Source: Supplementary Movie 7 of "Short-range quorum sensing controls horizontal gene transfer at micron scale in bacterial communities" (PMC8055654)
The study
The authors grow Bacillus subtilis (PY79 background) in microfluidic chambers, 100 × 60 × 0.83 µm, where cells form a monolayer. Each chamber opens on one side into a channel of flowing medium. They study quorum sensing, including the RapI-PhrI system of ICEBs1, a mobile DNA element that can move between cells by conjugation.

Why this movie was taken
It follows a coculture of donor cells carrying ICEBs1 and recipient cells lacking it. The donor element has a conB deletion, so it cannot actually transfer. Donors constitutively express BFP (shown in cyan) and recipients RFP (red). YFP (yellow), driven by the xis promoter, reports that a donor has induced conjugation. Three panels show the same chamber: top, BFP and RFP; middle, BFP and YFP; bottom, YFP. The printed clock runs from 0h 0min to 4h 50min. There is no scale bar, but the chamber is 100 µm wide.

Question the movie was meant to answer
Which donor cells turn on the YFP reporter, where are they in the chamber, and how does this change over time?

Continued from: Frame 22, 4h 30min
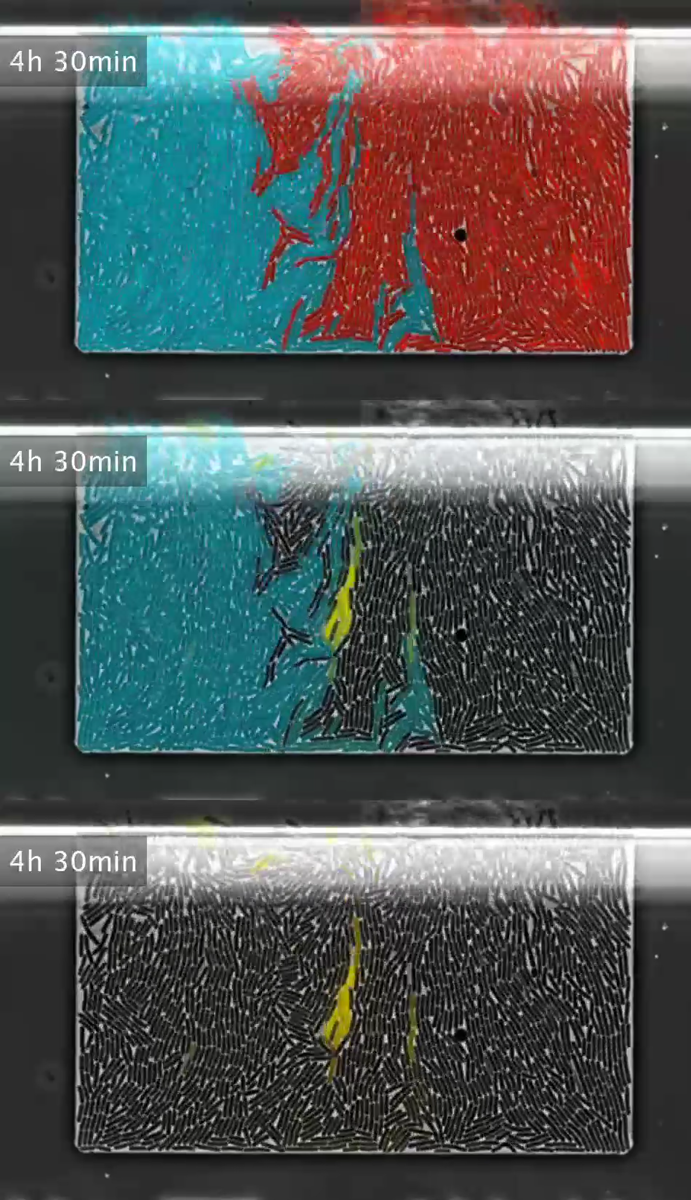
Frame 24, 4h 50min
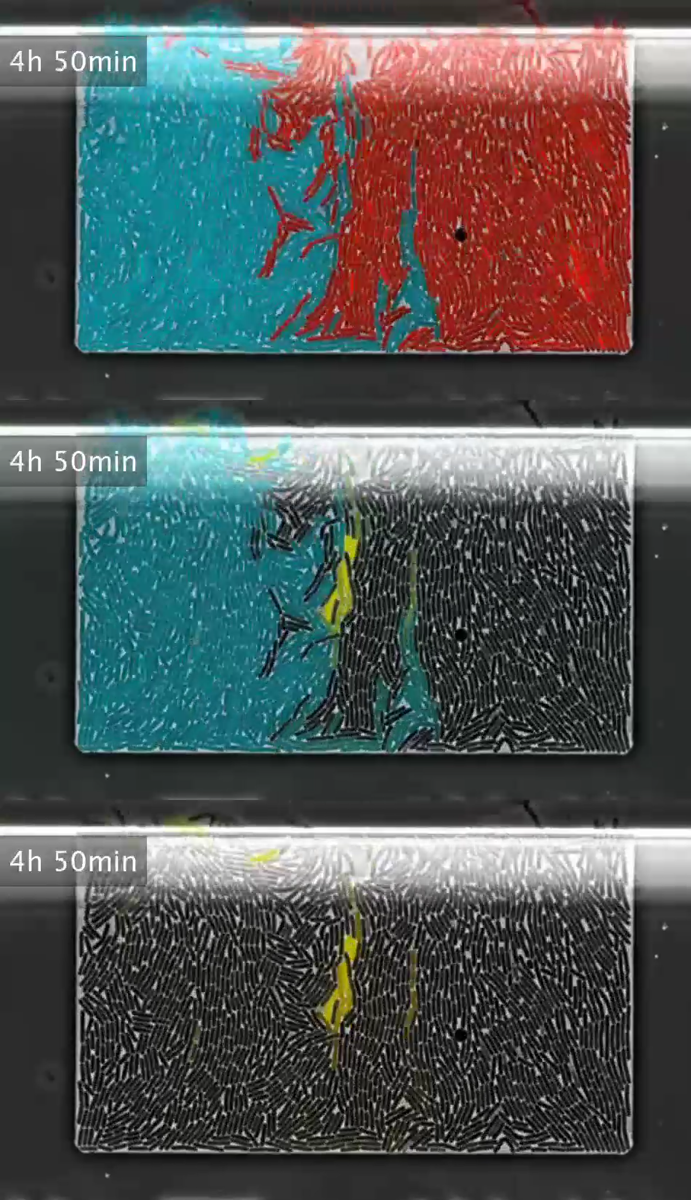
The newer line finally slips a little. The file from the back-wall cluster still extends between recipients, its tip advancing about 8 µm. Its YFP holds for the first 10 minutes and then dims, most in the thin leading rods, by about a quarter. A single 10-minute dip may mean that weak expression has stopped keeping pace with growth, or only that the stretched file is harder to see; either way, a narrow recipient-flanked file does not guarantee a strong switch.

The main strand keeps its strong signal only in the clump, where xis expression probably continues although donors now make up about half its neighbourhood. Growth shifts its rear about 3 µm outward and its leading end about 5–6 µm, as YFP-negative cells lie between its bright pieces and the outer rods fade. The donor behind it stays much dimmer, and donors alongside remain off, so induction still passes mainly down the lineage.

The block's faint donor holds its very low signal without recruiting kin, consistent with PhrI preventing stronger induction. At the mouth, a YFP-positive donor lies crosswise, held against the outflow, and keeps brightening, possibly a late induction; its origin is still unclear. True time is probably 3h 50min.

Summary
Donors carrying ICEBs1 take a local census. From other work, RapI switches on conjugation genes, while PhrI secreted by donors inhibits RapI and reaches only short distances because cells take it up [PMC9578413]. A donor among kin should therefore stay off, and one among recipients may induce. At 0h, xis-driven YFP was confined mainly to thin donor files within recipient territory, while nearly the whole donor block was off. Over the first 80 minutes, the strand's back-wall half and one donor in a recipient-rich pocket brightened, whereas the widening back-wall file faded. From about 1h 30min, growth mainly exported this pattern: outer pieces dimmed at roughly the rate of dilution (doubling about 1.5 h) and washed out, while a bright clump kept expressing and moved outward. Meanwhile the narrow tip of the back-wall cluster brightened between about 1h 30min and 2h, held weak YFP for some 100 minutes of growth, and dipped only in the last frame. With conB deleted, neighbourhoods changed only through growth and movement. Labels ending in 30, 40 or 50 run an hour fast, so the end is near 3h 50min.

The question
Donors in narrow, recipient-flanked files near the closed back wall turn YFP on; the donor block, including most of its border, stays off apart from rare faint cells. At 0h about a third of donor area with mostly recipient neighbours within 5 µm was clearly YFP-positive, against well under 1% of donor area with mostly donor neighbours. Over time, one pocket donor induces, outer strand cells are exported, and by the end strong signal remains mainly in one advancing clump and one donor at the mouth, with weaker YFP in the second file. The movie answers where and when clearly (0h, 1h 20min, 2h, 3h, 4h 50min label), but why only partly. Recipient neighbours favour induction without guaranteeing it, few independent switching events are visible, and shared lineage is confounded with position. PhrI itself is never seen.

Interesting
Induction may have memory. The clump stays bright for hours although donors come to form about half its neighbourhood within 4 µm, while outer rods with more recipients dim, and a short recipient-flanked segment stayed dim from 0h 20min to 2h. This suggests slow or bistable switching. Moderate confidence, since stable YFP also persists and the clump sits near the display ceiling; test with a destabilised reporter, lineage tracking and PhrI pulses.

Donor file width may set induction strength. The back-wall file faded as it became a cluster, yet its narrow tip brightened and then held its signal while the base went off. In the companion movie of the regulatory-only element (Movie 5), PhrI producers silence receivers to about 3–4 µm, a similar scale. PhrI shared among a few kin may be enough to repress. Moderate confidence; compare neighbour fractions across many chambers, with phrI-deleted donors and with recipients unable to import PhrI.

Isolated donors among kin sometimes show faint YFP, and three lose it abruptly, at the side wall, at the back wall and inside the block. Noise in RapI or import could cause escape, and lysis or displacement the loss. Low confidence; track cells faster with a RapI reporter and a membrane-integrity dye.

